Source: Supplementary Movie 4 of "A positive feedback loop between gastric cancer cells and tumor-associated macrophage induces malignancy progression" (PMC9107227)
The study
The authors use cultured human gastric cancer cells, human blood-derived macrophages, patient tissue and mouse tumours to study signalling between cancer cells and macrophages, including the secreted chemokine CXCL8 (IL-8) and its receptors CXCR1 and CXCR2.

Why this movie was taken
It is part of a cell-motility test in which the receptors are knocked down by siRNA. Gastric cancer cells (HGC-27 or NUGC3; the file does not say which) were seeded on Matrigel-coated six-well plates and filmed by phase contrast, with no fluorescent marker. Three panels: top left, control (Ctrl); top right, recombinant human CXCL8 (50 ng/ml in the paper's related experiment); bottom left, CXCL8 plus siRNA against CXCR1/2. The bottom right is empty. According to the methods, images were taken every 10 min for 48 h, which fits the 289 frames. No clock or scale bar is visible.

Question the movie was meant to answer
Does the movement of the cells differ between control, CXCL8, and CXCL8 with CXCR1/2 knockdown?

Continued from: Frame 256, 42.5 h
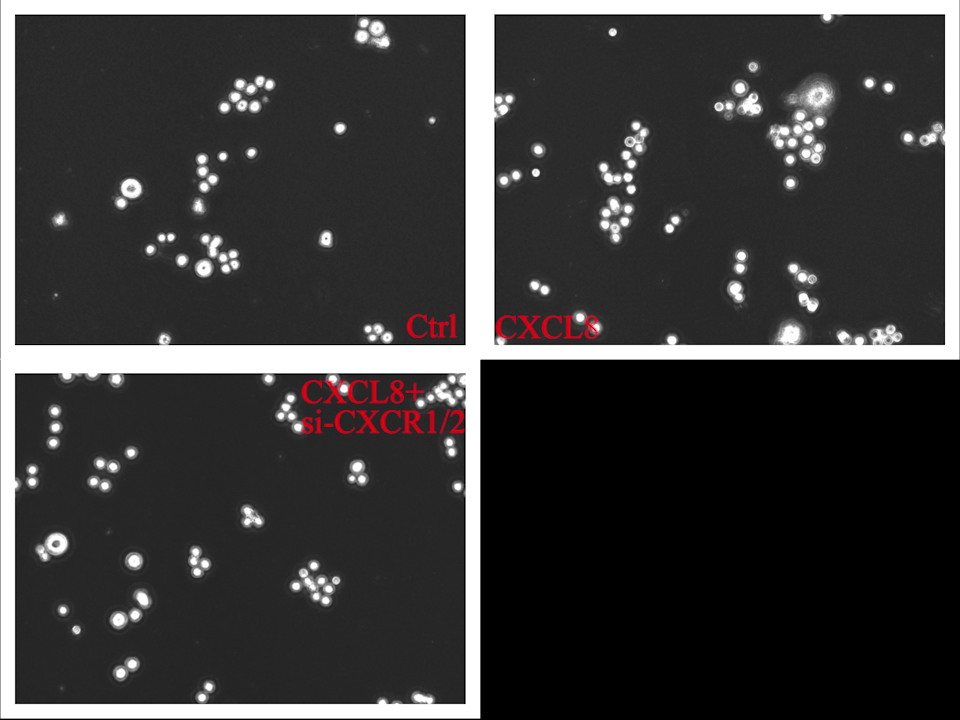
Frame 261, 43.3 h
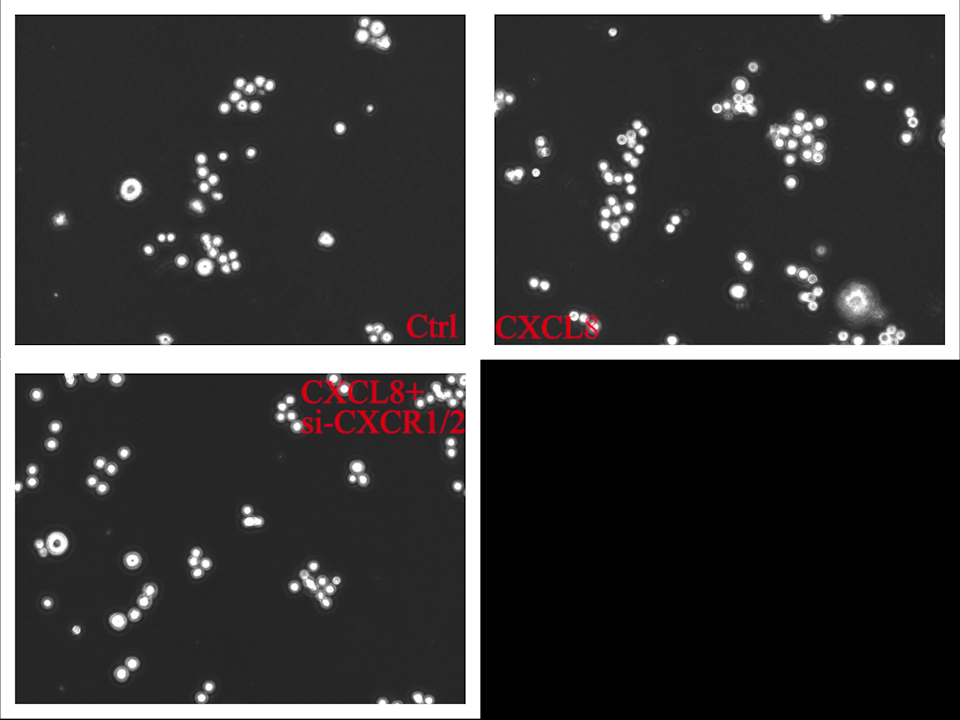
The gastric cancer cells resist at least some of the fluid disturbance: with CXCL8, the large floating aggregate leaves the right-hand cluster after 42.8 h and passes the group below it by 43.0 h, without dragging either along. The four-cell chain that was displaced earlier lies off this path. Near the field edge, two of that chain's small cells pivot around a third over about 40 min, which may be active crawling.

Cells are also recombining after faulty division. A lobed CXCL8 cell takes in its smaller partner and becomes a single large body by 43.2 h, and in control the large ring-like cell draws in its last small neighbour at 42.8 h, leaving one larger outline by 43.0 h. Furrow regression or fusion fits both, although stacking could hide daughters in the first. A CXCL8 singlet near the opposite edge becomes two or more bodies at 43.3 h.

After receptor knockdown, two cells that have overlapped since about 36 h come apart, rearranging a contact rather than dividing anew. The cell that had joined an upper pair by 42.3 h leaves it again between 42.7 and 43.0 h, showing how brief these contacts are. Motility still does not separate CXCL8 from knockdown.

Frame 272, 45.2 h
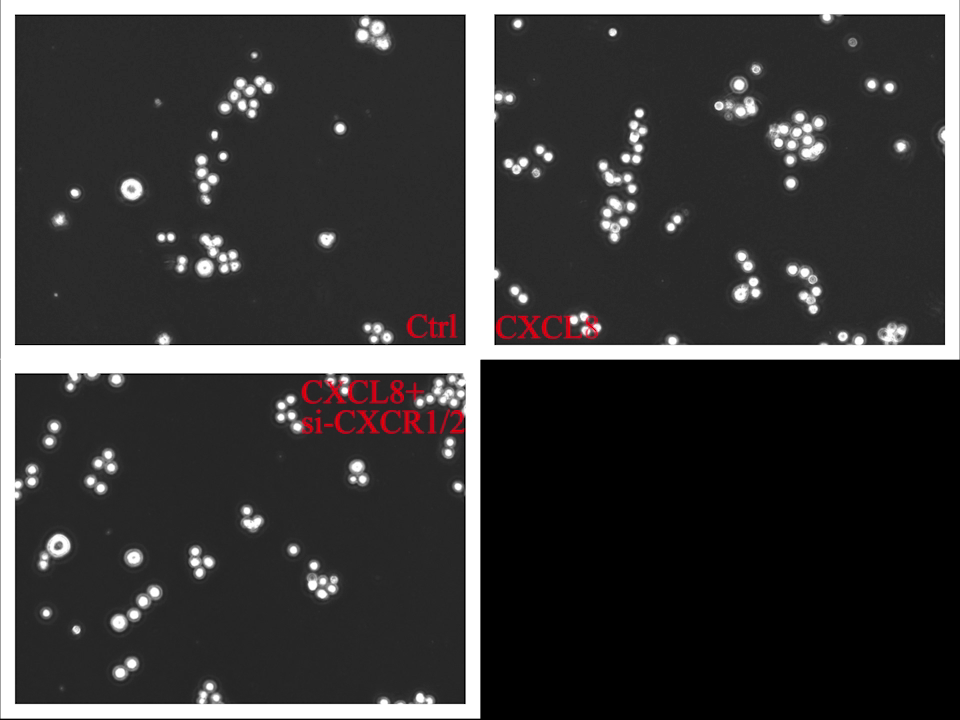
The gastric cancer cells loosen their ties but keep travelling, and the fastest travel is probably not crawling. With CXCL8, two cells of the right-edge chain leave the third behind by 44.3 h, cross open matrix as a pair, and end against the large lobed cell by 45.2 h. They cover many cell diameters, fastest between 44.5 and 44.8 h, while bystanders stay put. Rolling or sliding on weak adhesions suits that speed for round cells, although fast amoeboid crawling is possible; this weakens my active-crawling reading of that chain.

Control is not immobile. A cell near the small pair beside the lower cluster moves off across about six cell diameters of open matrix between 43.3 and 45 h, more steadily than the dim cell and irregular body that glide past and are probably drifting, and a long-stationary singlet sets off at about 45 h. After knockdown, one cell moves out from the large cluster while the rest pack together, and a singlet joins a nearby group.

Division continues. The lobed CXCL8 cell on the opposite edge resolves into about three cells, consistent with multipolar division; a control singlet becomes two, and a knockdown pair at the lower edge grows to about four. Conditions still overlap in motility.

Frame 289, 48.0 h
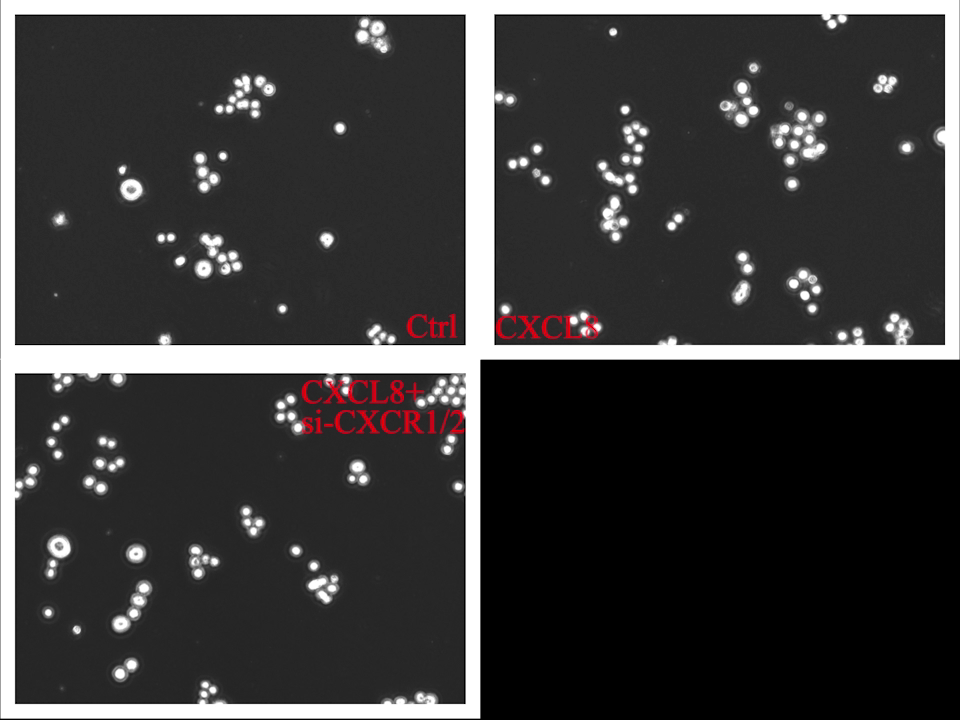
The gastric cancer cells end the 48 h still round and still dividing, so no condition reached the flattened, polarised crawling usual on a firm, adhesive matrix. With CXCL8, a pair becomes four cells between 47 and 48 h, probably near-synchronous division of sisters. After receptor knockdown, an upper pair also becomes four, a five-cell group reaches about seven, and two cells in the lower right cluster end elongated, probably dividing.

The CXCL8 pair that had reached the lobed cell slides around it by 45.7 h and reaches the field edge, still paired, at 46.0 h, fitting weak grip on the matrix but a lasting bond between the partners. The lobed cell condenses, then elongates by 48 h, perhaps attempting division again.

Better crawling candidates occur in both CXCL8 and control: a CXCL8 cell gradually leaves its partner and passes a dim neighbour, while the control cell that set off at about 45 h passes the large ring-like cell, turns back to it by 46.7 h and then moves around its edge. Such a reversal is hard to explain by steady flow. This field therefore shows, at most, a modest CXCL8 advantage and no clear reversal by knockdown; cell tracking across replicate fields would be needed.

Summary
Gastric cancer cells on Matrigel would normally grip the matrix through integrins and crawl by actin protrusion and myosin contraction, which CXCL8 could tune through CXCR1/2. Here they stayed round for 48 h, with no resolved lamellipodia or tails, so grip appeared weak. Cells began shifting and pairing within 6 h, and probable divisions in all conditions by 12 h built the sparse singlets into clusters. Rough counts rise about threefold in every field, although settling inflates the control. Some touching pairs coalesced into one larger body, with CXCL8 at 4.3 h and after knockdown at 16.3 and 23 h. Each opened into three or four bodies 11–14 h later and partly recombined; large cells in all three fields did the same. From 14 to 18 h, contacts proved reversible: a five-cell knockdown group dispersed and a CXCL8 pair parted and rejoined. CXCL8 cells exchanged neighbours most clearly at 24–29 h. Knockdown cells also travelled, especially at 21–23 and 34–39 h. Sudden group shifts at about 34, 41 and 41.5 h, and large floating aggregates at 41.5–43 h, suggest that some later displacement was passive. By 48 h, all fields held compact or chain-like clusters.

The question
The movie answers this only partly. Between 24 and 29 h, about 12% of ten-minute steps with CXCL8 exceeded roughly 0.4 cell diameter, against 3–4% after knockdown and 4–8% in control, suggesting a modest CXCL8 effect that knockdown may blunt. The gap did not last: after 33.5 h CXCL8 and knockdown rates overlap, and knockdown cells crossed open matrix at 21–23, 34–39 and 42 h, while control stayed lowest until about 43 h. Early control movement is mostly drifting, unattached cells. Comparing 18.0, 36.5 and 48.0 h, many clusters in all three fields remain near their starting sites. Division, settling, sliding and different starting densities confound the comparison, and knockdown efficiency is not shown. This single field per condition neither establishes nor excludes CXCR1/2 dependence; replicate single-cell tracks are needed.

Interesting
1. Merged pairs later divide into several bodies at once. This suggests that fusion or failed cytokinesis makes polyploid cells that then divide multipolarly, as reported in heat-stressed cancer cells (PMC6721694), and could generate aneuploidy. Two CXCL8 lineages broke up twice, 21–27 h apart, as expected of a cell cycle. Confidence is moderate: merged outlines are about 1.6 times a single cell's, as for joined volumes, but stacking cannot be excluded without nuclear labels. Image H2B, tubulin and membrane reporters in 3D, and compare frequencies across conditions.

2. A large cell in the control field and another in the knockdown field persist, enlarge and become ring-like. The control one breaks into about four bodies at 32 h, keeps two small neighbours, then takes them back at 40 and 42.8 h. They may be polyploid giant cells, with the dark centre perhaps a vacuole or a focus effect; identity is uncertain. Measure DNA content, senescence and membrane markers alongside lineage tracking.

3. Cells proliferate without visible spreading, suggesting that division is uncoupled from strong matrix adhesion. A companion film with the same three panels shows many CXCL8 cells spreading by 32–48 h, but few control cells, so the failure to spread here may reflect a different cell line as well as coating or integrin engagement. Vary cell line, coating and stiffness, stain focal adhesions, and block integrin or FAK signalling.

